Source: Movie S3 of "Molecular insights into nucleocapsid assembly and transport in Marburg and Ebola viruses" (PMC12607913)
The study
The authors express fluorescently tagged Marburg or Ebola virus proteins in cultured human cells, without infectious virus in most experiments, and use live-cell imaging to ask which viral proteins are needed to build nucleocapsid-like structures and how these behave in the cytoplasm.

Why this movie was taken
It belongs to a test with a minimal set of Marburg virus proteins under different cytoskeletal drugs. Huh-7 cells were transfected with plasmids for NP, VP24, VP35 and VP35 fused to GFP; no VP30, polymerase L or minigenome is listed. Nocodazole (15 µM), which disrupts microtubules, was added 17 h after transfection, and imaging began after 3 h of treatment. Companion conditions used DMSO or cytochalasin D, which disrupts actin filaments. Single greyscale panel: bright signal is VP35-GFP. The related figure used one image every 3 s for 3 min; this file has 45 frames, so its exact interval and duration are uncertain. No clock or scale bar is visible.

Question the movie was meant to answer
With only these viral proteins and with microtubules disrupted, where is the VP35-GFP signal, and does any of it move, how far and in what manner?

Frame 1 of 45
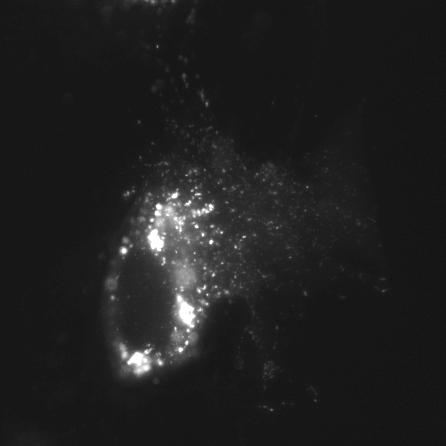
This Huh-7 cell is building Marburg nucleocapsid-like assemblies from only NP, VP35 and VP24, and VP35-GFP reports where VP35 collects. In other work, NP polymerises around RNA into a helix, and VP24 and VP35 bind along it to form the rigid mature structure. Assembly centres on inclusion bodies, and finished rods, close to a micrometre long, then travel to the plasma membrane, mainly driven by actin polymerisation. VP30, L and a minigenome are absent, so the test is whether the three-protein core can move with microtubules disrupted. Directed runs would argue against a need for intact microtubules, whereas jitter alone would suggest diffusion or confinement.

At this moment VP35 is strongly concentrated in the cytoplasm. Three large accumulations, probably inclusion bodies, hug the dark oval that is most likely the nucleus, which largely excludes the protein. Many smaller puncta crowd around them and thin out across the broad spread cytoplasm, with some reaching its far edges and narrow extensions. VP35-positive material has therefore already dispersed, either by earlier transport, including before the drug, or by local assembly. A few puncta look elongated, which fits nucleocapsid-like rods, but movement during exposure or adjacent spots could look the same. One frame cannot show motion.

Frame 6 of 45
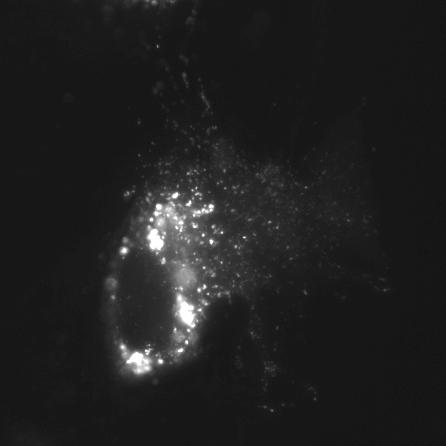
Over these five steps the cell sorts its VP35-bearing material into two mobility classes. The large perinuclear accumulations hold their place and outline, as do many bright puncta beside them, including a short row near the upper accumulation. Such bodies are probably too big, or too entangled in the crowded cytoplasm, to diffuse noticeably in this time, and no fusion or shedding of rods is visible.

The fainter puncta in the spread cytoplasm behave differently: their pattern is largely redrawn, and a few can be followed. In the thin lamella toward the far edge, one spot moves steadily inward by about a tenth of the nuclear length, keeping its heading at every step. Free diffusion would not hold a course like that, so this assembly is probably being carried, and with nocodazole present an actin-based drive is the likelier one from other work. Just beyond the lower margin of the spread cytoplasm, another spot creeps outward more slowly. In the upper extension, neighbouring spots form a thinner, longer streak, which could be a rod sliding or turning, or spots in line.

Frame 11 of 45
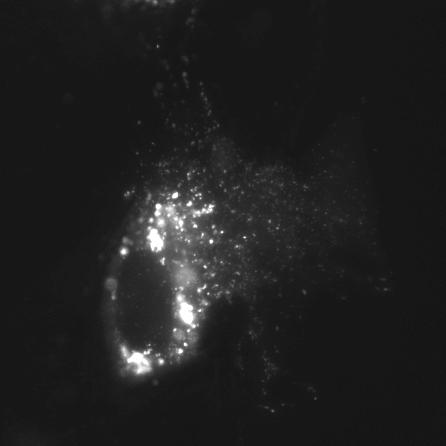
The cell keeps the same two mobility classes, and some of its small VP35-bearing assemblies now make directed runs despite nocodazole. The three perinuclear accumulations stay anchored, with only minor changes at their edges, and the bright row near the upper one persists, so the inclusion bodies show no clear release of material. The lamella spot keeps moving inward but slows by the end. In the lower extension a spot sets off from farther out toward the cell body, while the spot beyond the lower margin goes on creeping outward. Runs therefore go both ways, and no net flow toward the periphery results.

In the upper extension, the thin streak breaks up into a file of separate puncta along the same line, which weakens my earlier reading of one rod. One of these puncta leaves the file and slides toward the cell body, so the extension works as a path for movement as well as a place of confinement. Actin bundles could guide it, but actin is not labelled here.

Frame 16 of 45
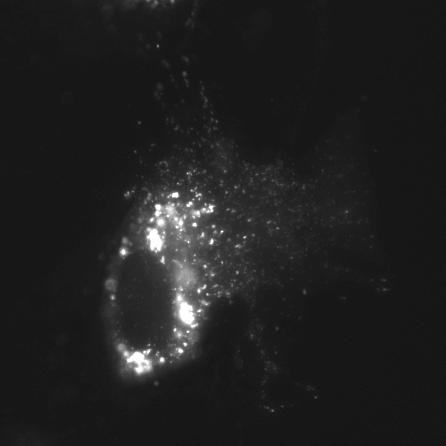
The cell holds its large VP35 stores in place while small assemblies go on travelling. In the lamella the followed spot stops, reverses and heads outward by nearly a tenth of the nuclear length, so the drive can change direction without microtubule-disrupting treatment abolishing it; a second spot taking over at the turn cannot be fully excluded. In the upper extension one punctum keeps sliding toward the cell body by a similar distance, and in the lower extension another moves the same way. The other puncta of the upper file stay on their path without outward advance.

At the lower store, the elongated lobe along the nuclear edge resolves into rounder, separate bodies, so its margin is less fixed than its core; nothing can be traced leaving it. The bright row near the upper store begins to part into two groups.

Next to the hazy round body beside the nucleus, a thin VP35-bearing strand, faint at the start of the interval, brightens and bends, reaching roughly an eighth of the nuclear length. Nucleocapsids are known as fairly stiff rods, so this bend probably reflects several assemblies lined up, or material drifting into focus; growth of one rod is not shown.

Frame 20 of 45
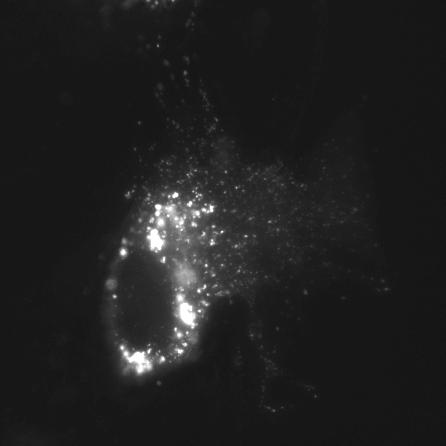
The cell keeps its large VP35 stores anchored while one small assembly makes a clear, straight run. In the lamella the followed spot heads outward at about 2% of the nuclear length per frame, covering nearly a tenth of that length in four steps without changing course. Such steady motion fits active transport far better than diffusion, and it proceeds with nocodazole present. In the upper extension a punctum continues toward the cell body, while in the lower extension another now moves outward, so the runs remain bidirectional.

The curved strand beside the hazy perinuclear body lasts one more step, then fades to a trace, while the body itself stays. That weakens my suggestion of a stable rim of VP35. A flexible or composite assembly probably moved away or tilted out of focus; no departure path is visible, so neither transport nor disassembly is shown.

Along the concave cell margin near the right-hand perinuclear accumulation, small puncta give way to short streaks running roughly parallel to the edge. Concave edges of spread cells often carry actin bundles, so rods may be aligning with such a bundle, but neighbouring puncta or movement during exposure could look similar.

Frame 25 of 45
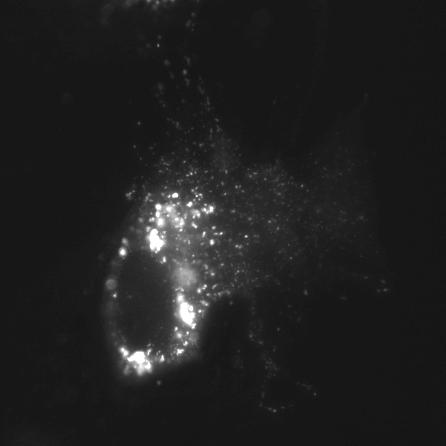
The cell goes on moving small VP35-bearing assemblies along curved and straight paths, while the three perinuclear accumulations stay anchored. In the lamella the followed spot continues outward, curves round and starts back toward the cell body. A path that bends without losing its pace suggests the assembly follows a track or propels itself through the cytoplasm; in other work, filovirus nucleocapsid-like structures are pushed by actin tails (PMC7407605), but no actin is labelled here. In the lower extension an outward-moving punctum meets one coming in from the far part of the process, so the same narrow path carries traffic both ways. The spot beyond the lower margin keeps edging outward.

Along the concave margin, the streaks resolve into a beaded arc that hugs the edge. This weakens my suggestion of single rods sliding there: several assemblies probably share a narrow rim of cytoplasm, lined up by actin bundles or simply confined by the edge. The bright row near the upper store keeps its place but now reads as two clusters. With nocodazole present, directed runs are therefore visible, alongside many assemblies that only jitter.

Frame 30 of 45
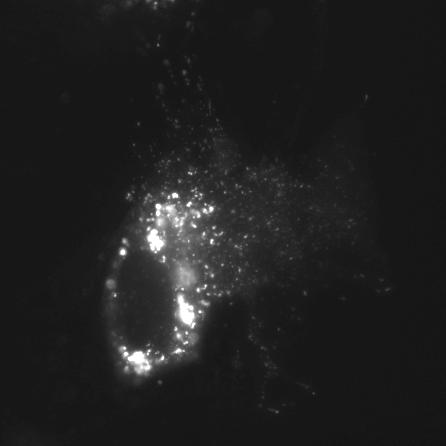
The cell sends the lamella assembly back inward, by about a tenth of the nuclear length in five steps, so it has now gone in, out and in again, unless another particle took its place at a turn. Its pace on the way back matches its pace out, which argues for an active drive that can reverse, still working with nocodazole present. In the lower extension, the particle leaving the meeting point continues outward.

In the upper extension, a fine streak stands apart from the puncta around it and shifts toward the cell body, while spots farther out creep slowly the other way. A narrow process would align micrometre-long nucleocapsid-like structures, which gives the rod idea back some weight; motion during exposure or neighbours in line remain alternatives. Along the concave margin the beaded arc breaks into separate puncta.

At the tip of the pointed upper-right corner, a very faint spot brightens abruptly early in the interval, stays there, and is elongated. An assembly probably turned or moved into focus, or more material joined it. It was not seen travelling there, so delivery is unproven. The perinuclear stores stay anchored.

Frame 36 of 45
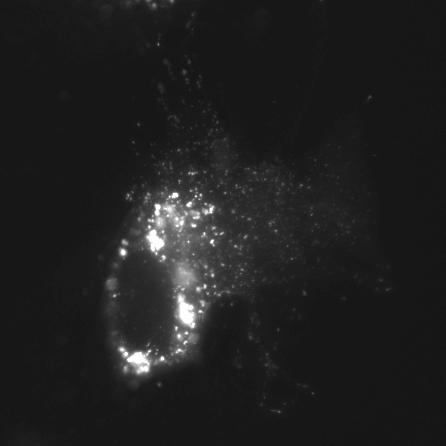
The cell drives another small assembly on a run while its three perinuclear stores stay anchored. Near the base of the upper extension, a bright spot moves away from the cell centre by almost a tenth of the nuclear length and then halts. The lamella assembly continues inward until I lose it among its neighbours, and in the lower extension a spot keeps moving outward. Runs with pauses, in both directions, fit transported nucleocapsid-like structures better than diffusion alone.

Other assemblies only turn. The isolated one at the pointed upper-right corner persists throughout, but swings from nearly parallel to the cell's long axis to a slanted pose and ends displaced by no more than about its own length. One elongated particle pivoting fits a rod-like nucleocapsid, though two unresolved particles remain possible; it behaves as if loosely tethered.

In the upper extension, the fine streak fades, while a spot from its lower end continues toward the cell body, so it was probably several particles in line. The dash at the end of the lower extension stays and looks longer. Beside the nucleus, the elongated body between the lower and right-hand stores gives way to separate puncta, suggesting a loose cluster rather than one rod.

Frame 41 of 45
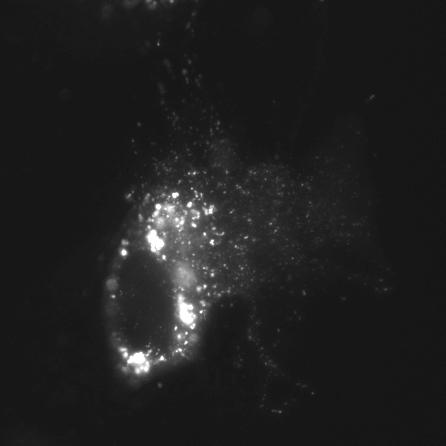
The cell reverses two of its travelling assemblies while its three perinuclear stores stay anchored. In the lower extension, the spot that had been moving outward turns and comes back toward the cell body by close to a tenth of the nuclear length. Near the base of the upper extension, the bright spot that had halted also turns back, over a slightly shorter distance, and looks elongated as it goes. Repeated reversals suggest that outward delivery is not guaranteed: an assembly's direction may depend on the local filaments it meets, though that is a guess.

The isolated assembly at the pointed upper-right corner does not run. It stays elongated and slanted and shifts outward by less than its own length, as expected for a single rod-like nucleocapsid that is tethered or confined.

In the cytoplasm just beyond the upper store, separate puncta give way to a short, hooked strand that lasts the last few steps. A stiff rod should not bend so sharply, so this is probably several assemblies touching or lying close together. The dash at the end of the lower extension shortens and now reads more like two spots, so its earlier lengthening was probably not rod growth.

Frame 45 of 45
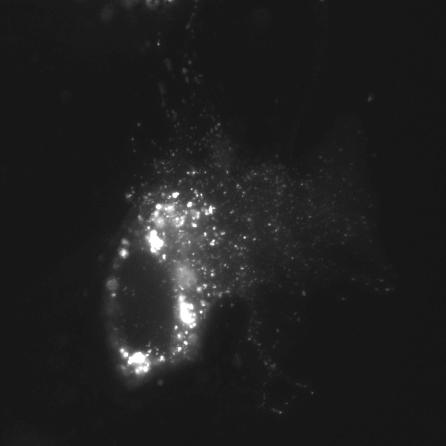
The cell ends the movie with directed and merely jittering assemblies side by side. In the lower extension, the returning spot continues a little farther toward the cell body, while the spot beyond the lower margin has resumed a slow outward creep after a pause. The assembly at the pointed upper-right corner keeps its slanted dash for most of the interval, then becomes a compact, rounder spot almost in place; a rod tilting toward the optical axis would do this, though defocus or two particles closing up could too. Beyond the upper store, the hooked strand breaks back into separate puncta, supporting a transient cluster over one bent nucleocapsid.

The perinuclear accumulations remain anchored, and no release is traceable. Across the movie, NP, VP35 and VP24 therefore yield inclusion-like stores, many small assemblies that stay local, and a smaller set that runs along straight or curved paths in both directions. The longest runs cover about a quarter of the nuclear length. Microtubule disruption does not abolish this. The companion cell given cytochalasin D shows spots that jitter in place with almost no runs, which points to actin, although one cell per drug is a thin comparison.

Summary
This Huh-7 cell, given only NP, VP35 and VP24, gathers VP35 into large perinuclear accumulations, probably inclusion bodies, and many small cytoplasmic assemblies, some of which travel. In other work, NP forms a helix on RNA, VP24 and VP35 complete the nucleocapsid (PMC9333320), and actin polymerisation moves it.

At 3 s per frame, the 45 frames would span about 2 min, but the interval is uncertain. Throughout, three large stores stayed beside the nucleus, changing mainly at their edges, with no traceable release. In the thin lamella, one assembly moved inward (frames 1–12), outward (12–24) and inward again (25–34), about a fifth of the nuclear length each way. In the upper extension a streak resolved into a file by frame 11, and puncta slid toward the cell body. In the lower extension, inward and outward movers met near frame 24; one then went outward until frame 36 and turned back. A perinuclear strand was visible by frame 9, brightest around frames 12–17 and almost gone by frame 20. A faint assembly at the pointed upper-right corner brightened at frame 26, pivoted by frame 36 and was rounder at frame 45. The bright row near the upper store parted into two clusters between frames 12 and 20.

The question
The movie largely answers the question. VP35-GFP is concentrated in perinuclear stores and surrounding puncta, with smaller assemblies reaching thin processes and cell edges. Most assemblies stay put or jitter, but a minority makes directed runs with nocodazole present: straight or curved, up to about a quarter of the nuclear length, in both directions, with pauses and reversals. The faster ones advance about 2% of the nuclear length per frame; for a nucleus of 15–20 µm and 3 s per frame, both assumed, that is roughly 100–130 nm/s, within the range reported for Marburg nucleocapsid-like structures (PMC6923871). Three viral proteins therefore appear enough for transport that does not need intact microtubules, though microtubule loss is not verified here. In the companion cytochalasin D cell, spots jitter with almost no runs, which supports an actin drive; it is one cell, and the DMSO condition was not compared. Fast or crowded particles could still be missed.

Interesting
1. Some movements are slow and steady rather than run-like. Two spots on the flank beside the upper extension drift outward together throughout the movie, the dash at the lower extension's end moves gradually outward, and the end spot of a neighbouring branch shifts toward the cell body. The shifts are sure; whether assemblies are carried, or tethered to a reshaping edge, is not. A membrane marker imaged alongside would separate cargo motion from edge motion.

2. Both extensions carry assemblies in both directions, and single particles reverse. Actin tails could push assemblies whichever way they point, or inward actin flow could carry some back. The two-way traffic is clear, its cause is not. Live actin labelling with tracking, before and after cytochalasin D in the same cell, would test this.

3. Hazy round bodies persist beside compact bright ones around the nucleus. They could be a looser VP35 compartment, an immature inclusion, or simply lie out of focus. Confidence is low. Z-stacks, NP and VP24 staining, photobleaching recovery and correlative electron microscopy would distinguish these.

